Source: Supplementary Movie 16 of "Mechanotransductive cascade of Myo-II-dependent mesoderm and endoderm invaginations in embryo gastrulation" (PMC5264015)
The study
The authors ask whether mechanical deformation influences tissue movements in early Drosophila embryos. They inject liposomes filled with magnetic nanoparticles (UMLs) into ventral cells, place the embryo ventral side about 5 µm from a row of iron micro-magnets (10 µm cubes, 20 µm apart, in a transparent membrane), and switch an external field 60 s on, 60 s off to apply pulsed forces to cells near the magnets.

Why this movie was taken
The embryo was injected with RNAi against snail, a gene needed for the normal pulsing of mesoderm cell apices, and then stimulated (caption: "mechanically"; the text describes magnetic pulses). It expresses Rok-GFP (green), a tagged Rho-associated kinase that acts upstream of myosin II. Red is probably the rhodamine-labelled UMLs, as in related movies; the caption does not say. Single panel, live spinning-disc imaging. The micro-magnets appear as dark shadows when in the light path; in a related experiment the array was removed partway through. Caption duration 1380 s, 100 frames (about 14 s each if evenly spaced); no clock or scale bar.

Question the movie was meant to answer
Does the distribution of Rok, or the shape of the tissue, change in a snail-RNAi embryo given magnetic pulses, and if so where and when?

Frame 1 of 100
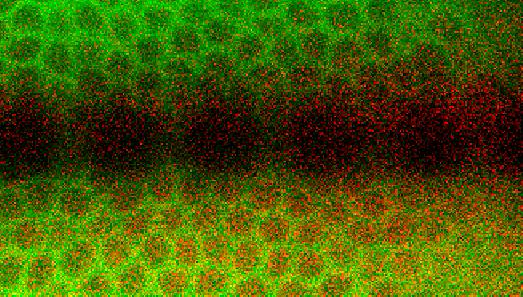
The ventral epithelium of this early Drosophila embryo is the prospective mesoderm, a single sheet of cells that normally folds inward. From other work, Snail drives pulsed constriction of the cell apices, while Twist, acting through Fog signalling, stabilises it. Fog activates Rho1, which recruits Rok to the middle of the apex; Rok then activates myosin II by phosphorylation, the actomyosin mesh shrinks the apex, and the tissue furrows. With snail knocked down, the cells should lack their own pulses, so the experiment asks whether magnetically imposed pulses can replace that mechanical input and bring Rok to the apex.

At the start, the sheet appears flat and unconstricted. Rok-GFP is diffuse and forms a honeycomb around dark, evenly spaced round areas of similar size on both sides of the magnet row. These are probably nuclei that exclude Rok, with the signal in the surrounding cytoplasm and cortex, which would place the focal plane below the apices. No cell shows a bright medial Rok spot, and there is no furrow. The probable UML signal is diffuse and stronger on one flank, but it is too noisy to map loaded cells. The magnets shadow the cells nearest the force, so low Rok signal there cannot be read as Rok loss.

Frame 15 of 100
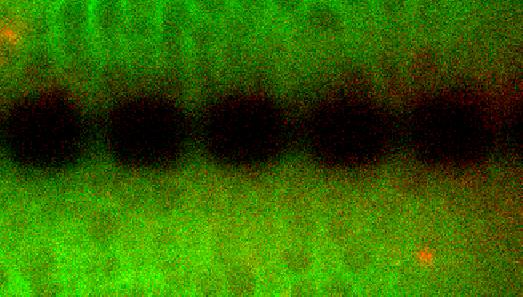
The ventral cells still hold Rok diffusely, and what changes most is the depth at which they are cut. On one flank the dark, probably nuclear areas lose more than half their contrast: they blur a little by frame 8, recover slightly around frames 11 and 12, then nearly vanish from frame 15. The probable UML haze falls away and the gaps between the magnets clear over the later part of this change. A section rising from the nuclei toward the apices would produce all of this, so the now nearly uniform Rok-GFP is better explained by sampling than by Rok redistribution.

On the other flank, nuclei look drawn out toward the magnets at frames 4 to 8, rounder at frames 9 to 14, and streaked again at frame 15. Tall columnar cells cut obliquely on a curved or tilted sheet look like this, so the streaks need not mean that force is stretching the cells. Tissue tilt under the pulses remains possible, but contrast on the two flanks shows no clear two-minute rhythm, and the frames do not mark when the field is on.

No medial Rok spots or furrow are visible. A compact focus in the probable UML channel persists on one flank and another enters opposite.

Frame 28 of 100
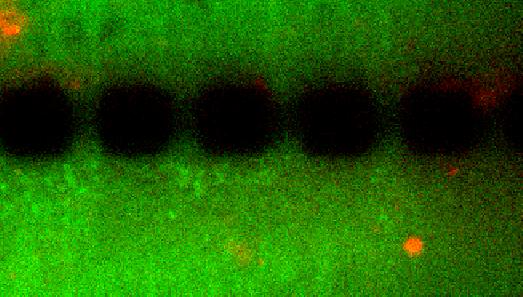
Rok is starting to concentrate into small patches in cells bordering the magnet row, seen on one flank only. The Rok-GFP there is nearly featureless through frame 21; faint grains appear beside the magnets around frames 22 to 24, and by frame 28 they form brighter dots and short clusters, with a few farther out. This gradual build-up over about a minute and a half is what early apical Rok recruitment would look like. Force-triggered Fog–Rho1 signalling could drive it, since Twist should still be present without Snail; the mesoderm-specific Fog receptor Mist needs Snail, but a second receptor, Smog, is present throughout the early embryo [PMC7054018]. Cell outlines are not resolved here, so medial and junctional Rok cannot be separated.

The nuclei on this flank had already faded by about frame 16, and the magnet edges reach their sharpest by about frame 23. The patches then keep growing while both stay steady, which favours recruitment over a refocus that merely exposed existing Rok, although a small depth change could still contribute. The opposite flank still shows nuclei and streaks, probably a deeper section, so its lack of patches is not informative. No furrow is visible.

The compact focus in the probable UML channel travels with the magnets while the nuclei beside them do not follow, so it probably sits on the array rather than inside cells.

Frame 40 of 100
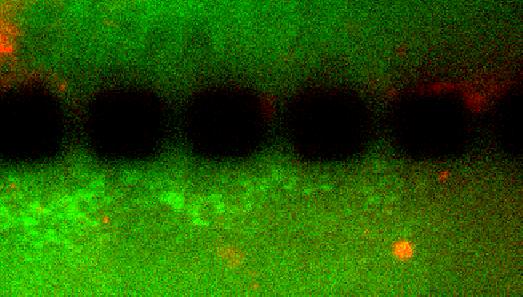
The ventral tissue jumps back and forth across the line of magnets while its cells keep their Rok clusters. At frame 32 the clusters and the nuclei on the opposite flank shift together by about two-thirds of a cell spacing, away from the magnets on the cluster side. They move further at frame 35, then swing back at frame 36; the magnets barely move. Both flanks go the same way, so this looks like bulk movement of the embryo, whereas simple attraction to the row would draw the two flanks in opposite directions. The frames cannot tell whether a pulse or repositioning caused it.

The faint Rok-GFP grains of frame 28 change little through frame 31, then nearly double in area at frame 32, in the same step as the jump. The same groups of clusters can be followed through it, so part of the increase is probably better exposure of apices emerging from the magnets' edge or coming into focus. Recruitment in the cells may continue underneath, because the clusters at frame 40 cover more area than at frame 34. Some look like compact blobs and others like partial rings, so medial and junctional Rok still cannot be separated.

At frames 37 to 39 these clusters vanish, a dark, probably nuclear area appears on their flank, and similar grains appear beside the magnets opposite; by frame 40 the original pattern is back. Rok is unlikely to disperse and reassemble that precisely. The tissue may have tilted, or slid far enough to carry the same band past the row, so the opposite grains need not be a second Rok population. No furrow is visible.

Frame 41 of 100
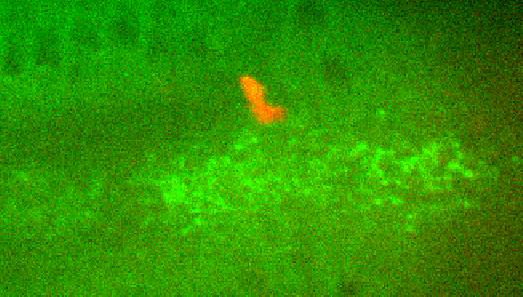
The ventral cells now reveal a broad band of Rok clusters, running lengthwise parallel to the former magnet row. The magnet shadows are gone, so the array was probably removed here, and with it the local force on the cells. The band overlaps only the margin of the former row; most of it lies beside the row, where clusters were already visible. Cells in the uncovered lane away from the band show mostly diffuse Rok. Most of this apparent jump in Rok is therefore clearer light and a different depth, with some uncovering at the band's edge, rather than recruitment within one frame. The cells must have assembled many of these clusters earlier, fitting the growth seen from frame 28. Rok forms many separate patches, as expected if individual apices recruit it, but without clear outlines medial Rok remains unproven.

Cells outside the band keep diffuse Rok, and one flank shows dark, probably nuclear areas. If the plane cuts apices in the band but nuclei beside it, the midline may be starting to sink inward; embryo tilt could look the same. No furrow lips are visible.

A large, probable UML aggregate lies beside the band. The compact focus that travelled with the magnets vanishes with them, supporting the idea that it sat on the array and did not mark loaded cells.

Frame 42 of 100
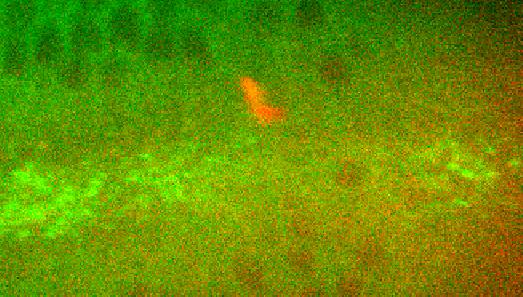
The ventral cells probably keep their apical Rok over this step, and what changes is which part of the sheet the section cuts. Rok-GFP clusters disappear from the middle of the band, where a faint, probably nuclear dark area now shows. Brighter clusters appear at one end, and a few short, lengthwise streaks remain at the other. Losing Rok in one region and recruiting it in another within about 14 s is less likely than the middle being sampled below its apices while the ends are cut near them. The probable UML aggregate stays put, arguing against the cells sliding along the band.

This shows that Rok-rich apices extend further along the midline than frame 41 revealed. Probable nuclei are now visible on both flanks, which fits a slightly sunken midline somewhat better than sideways tilt, but they do not line up with the clearest Rok patches, so a furrow is unproven. The higher background in the probable UML channel suggests a refocus or changed settings, so I would not compare Rok amounts across this step.

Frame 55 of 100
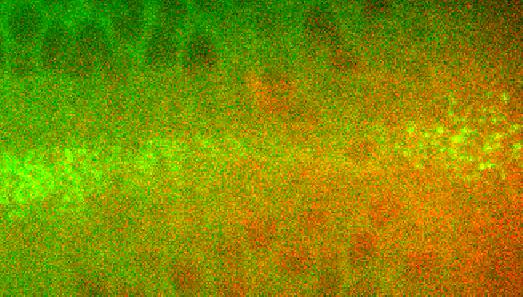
The ventral sheet is now probably narrowing across the midline, the first sign here of tissue movement that could lead to furrowing. One flank's probable nuclei advance steadily toward the Rok band, by up to about a cell spacing. The nucleus within the band moves about half as far the same way, and the opposite flank barely shifts. Seen from the band toward its clearer end, both flanks are therefore drawing nearer. This gradient weakens my tilt or simple-drift explanation, since rigid sliding would carry all cells equally. Rok-driven myosin contraction of the apices would pull neighbours inward like this, though no furrow lips are visible. The magnets have been out of view since frame 41, so a direct magnetic pull is an unlikely cause; the cells probably generate this movement themselves.

At one end of the band, Rok-GFP changes from a few short streaks to many compact dots, increasing mainly after frame 46. They lie closer together than the flank nuclei, suggesting either shrunken apices or several Rok foci per cell. At the other end, Rok clusters become finer and less distinct, and those toward the middle fade, probably as the cells leave focus. The probable UML aggregate also fades nearly in place, perhaps changing depth. Whether the earlier pulses started this contraction cannot be judged from this embryo alone.

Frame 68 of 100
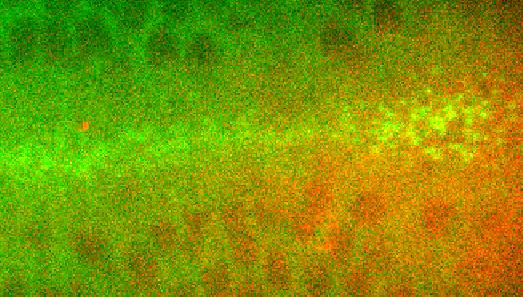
The ventral sheet keeps converging on its midline and is probably starting to fold inward. Over about three minutes, one flank's probable nuclei move nearly another cell spacing toward the Rok band, the band moves roughly half as far in the same direction, and the opposite flank barely moves. The cells therefore close in on the band from both sides. The narrowing gap between flanks cannot come from drift, but a slow sideways shift of the whole tissue could make the approach look one-sided. The compact probable UML spot does not settle this, because it creeps a little the same way as the band.

Where the section was patchy, Rok-GFP now forms a narrower, nearly continuous stripe. At one end its dots crowd into larger clusters, as expected if Rok-activated myosin shrinks and gathers the apices; at the other the clusters blur into a line, perhaps as apices leave focus. The clear zone also extends lengthwise toward the middle while its clusters and nearby nuclei drift slightly the other way. More Rok-rich apices are therefore being resolved or recruited there, and the cells are not sliding along the midline toward the middle.

Rok-rich apices now lie at the depth of nuclei on both flanks. A convex ventral surface should give the opposite arrangement, so a shallow furrow is likelier than I judged at frame 42, though its lips remain unseen.

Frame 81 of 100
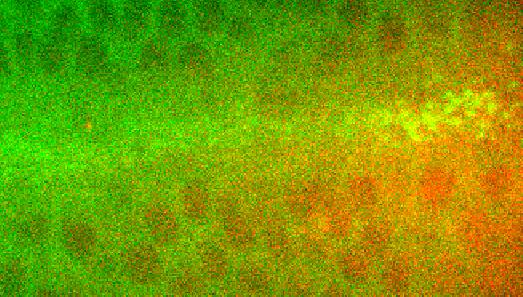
The ventral sheet finishes most of its convergence, and the motion passes from one flank to the other. The flank that led so far keeps approaching the Rok band until about frame 74, then slows almost to a stop. From about frame 73 the flank whose probable nuclei barely moved before begins to shift toward the band from the opposite side. The band itself also stops moving at about this time, so much of the switch probably reflects a sideways drift of the whole tissue that ends here, while both flanks close on the band before and after it. The gap between the flanks shrinks through the whole interval, which drift or rigid tilt cannot produce. Rok-activated myosin pulling neighbouring cells toward a forming furrow would do so.

At the sharp end of the band, Rok-GFP clusters pack into denser, partly merged groups in a strip only slightly narrower than before, and their total bright signal falls somewhat. Crowding of shrinking apices would explain the packing, while focus or some Rok loss could explain the fall. Elsewhere the Rok stripe fades and blurs, perhaps because those apices have moved deeper, although focus or reduced Rok could look similar. Furrow lips and medial Rok remain unresolved.

The probable UML haze also fills some nuclear areas, so it is probably out-of-focus light or free dye and should not be used to identify loaded cells.

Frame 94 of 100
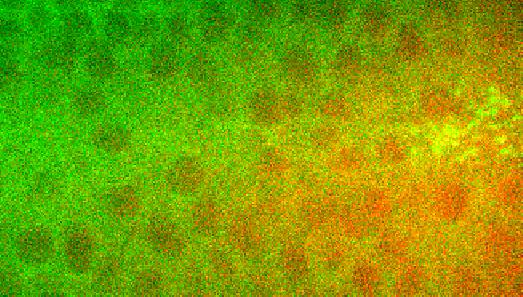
The ventral sheet has stopped narrowing, and the case for a deepening furrow is weaker. From about frame 84, probable nuclei on both flanks shift the same way across the midline, so one flank approaches it while the other retreats; their separation stays similar at the Rok-rich end and grows slightly at the other. From about frame 92 the nuclei and remaining Rok patches also slide lengthwise together, toward the Rok-rich end, which fits bulk tissue movement or embryo drift.

Along most of the former Rok stripe, nuclei emerge nearly in place from about frame 87, and the compact UML spot disappears soon after. The section therefore probably now passes below those apices, because the midline rose, a shallow furrow relaxed, or focus deepened. This corrects my frame 81 suggestion that the stripe faded because apices sank. Flank cells closing over sunken apices is less likely.

At the sharp end, Rok patches persist but spread into looser groups, one beside a newly visible nucleus. Rok recruitment thus appears to outlast convergence, though Rok loss elsewhere cannot be excluded.

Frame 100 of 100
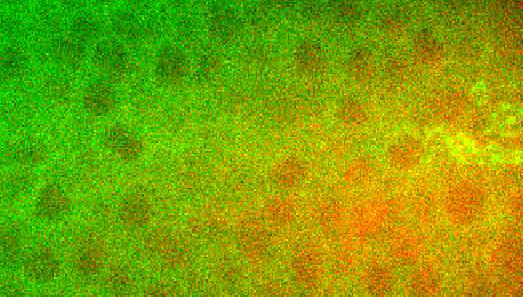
The ventral sheet ends without a deepening furrow, and at one end it is relaxing. Over the last minute or so, nearly all the probable nuclei and the Rok patches slide lengthwise together, toward the Rok-rich end, so this shared motion is probably bulk tissue flow or embryo drift. At the end lacking Rok patches, one flank's nuclei also retreat from the midline while the opposite flank barely moves, so the flanks have given back roughly a third of their earlier approach there. A nucleus between them sharpens, as expected if cells there spread apart. Flank spacing at the Rok-rich end hardly changes, so the loss of convergence is local.

There, Rok-GFP stays clustered beside nuclei, some of it in ring-like dots. Its compact clump is drawn into a lengthwise strip only in the final frame, which could be focus. Rok recruitment thus persists in some cells without visible invagination.

The movie supports Rok clustering and transient convergence after stimulation despite snail knockdown, but cannot show that the magnetic pulses caused them or that Rok was medial.

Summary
In the ventral mesoderm, Twist-driven Fog signalling is known to activate Rho1, which brings Rok to cell apices. Rok activates myosin II, and contracting apices fold the sheet. Snail normally supplies apical pulsing; here it is knocked down and magnetic force is applied instead.

At the start, Rok-GFP was diffuse around probable nuclei in a flat sheet. Small Rok clusters built up beside the magnets from about 5 min (frames 22–28). From about 7 min (frame 32) the tissue jumped back and forth across the magnet line, and cluster area rose partly in those steps, reaching its largest visible extent by frames 35–40. Once the magnets disappeared (frame 41), the clusters proved to belong to a lengthwise band lying mostly beside the former row. From about 10 to 19 min (frames 42–82), with the magnets gone, the flanks closed by roughly two to three cell spacings and Rok patches crowded together at one end. This fits actomyosin contraction, although myosin was not imaged. Convergence then stopped, nuclei emerged along much of the former stripe, and one end relaxed while Rok stayed clustered at the other (frames 84–100). No furrow lips appeared.

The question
Yes for clustering and transient narrowing; sustained invagination is not shown. Rok changes from diffuse signal to clusters, first beside the magnets (frames 22–31, at steady apparent depth, so probably recruitment) and then along a band (frames 41–42). The jumps at frames 32 and 41 owe much to tissue shifts, light and focal depth. Tissue shape changes too: flank nuclei converge between frames 42 and 82, then converge no further or partly retreat by frames 94–100.

Companion single-embryo movies help with cause. Unstimulated snail-RNAi (Movie 15) keeps diffuse Rok with no such band, and stimulated snail plus Fog RNAi (Movie 17) also shows none, even when its array is removed. Wild type (Movie 14) forms a similar band and then a slit-like furrow. This supports a need for stimulation and Fog, but one embryo each, cut mostly at the nuclei in both knockdown controls, is not proof. A review reports that magnetic pulsing stabilised Rok and myosin II and induced invagination in snail mutants [PMC7043108]. Pulse timing, and medial rather than junctional Rok, cannot be read here.

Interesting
Rok clustering outlasts convergence. At frames 94–100, Rok remains at one end although narrowing has stopped. Myosin may be inactive, or apices poorly coupled without Snail. I am moderately sure of the persistence, unsure of the cause. Imaging myosin II, E-cadherin and Rok in depth stacks, with laser cuts to measure tension, would test this.

Convergence proceeds after the magnets have gone. Stimulated cells may keep contracting by themselves once Rok is recruited, or residual timing differences may matter. I am sure of the order, not of the cause. The apparent hand-over from one flank to the other near frame 74 is probably a change in whole-tissue drift, because both flanks approach the band before and after it. Removing the array at different times, and tracking cells against a fixed vitelline-membrane reference, would help.

Rok often forms several dots or partial rings, packed more closely than nearby nuclei (frames 40, 81, 100). Cells may hold multiple or junctional foci rather than one medial focus, or apices may be very small. My confidence is low; a membrane marker with apical stacks in stimulated and unstimulated embryos would decide.

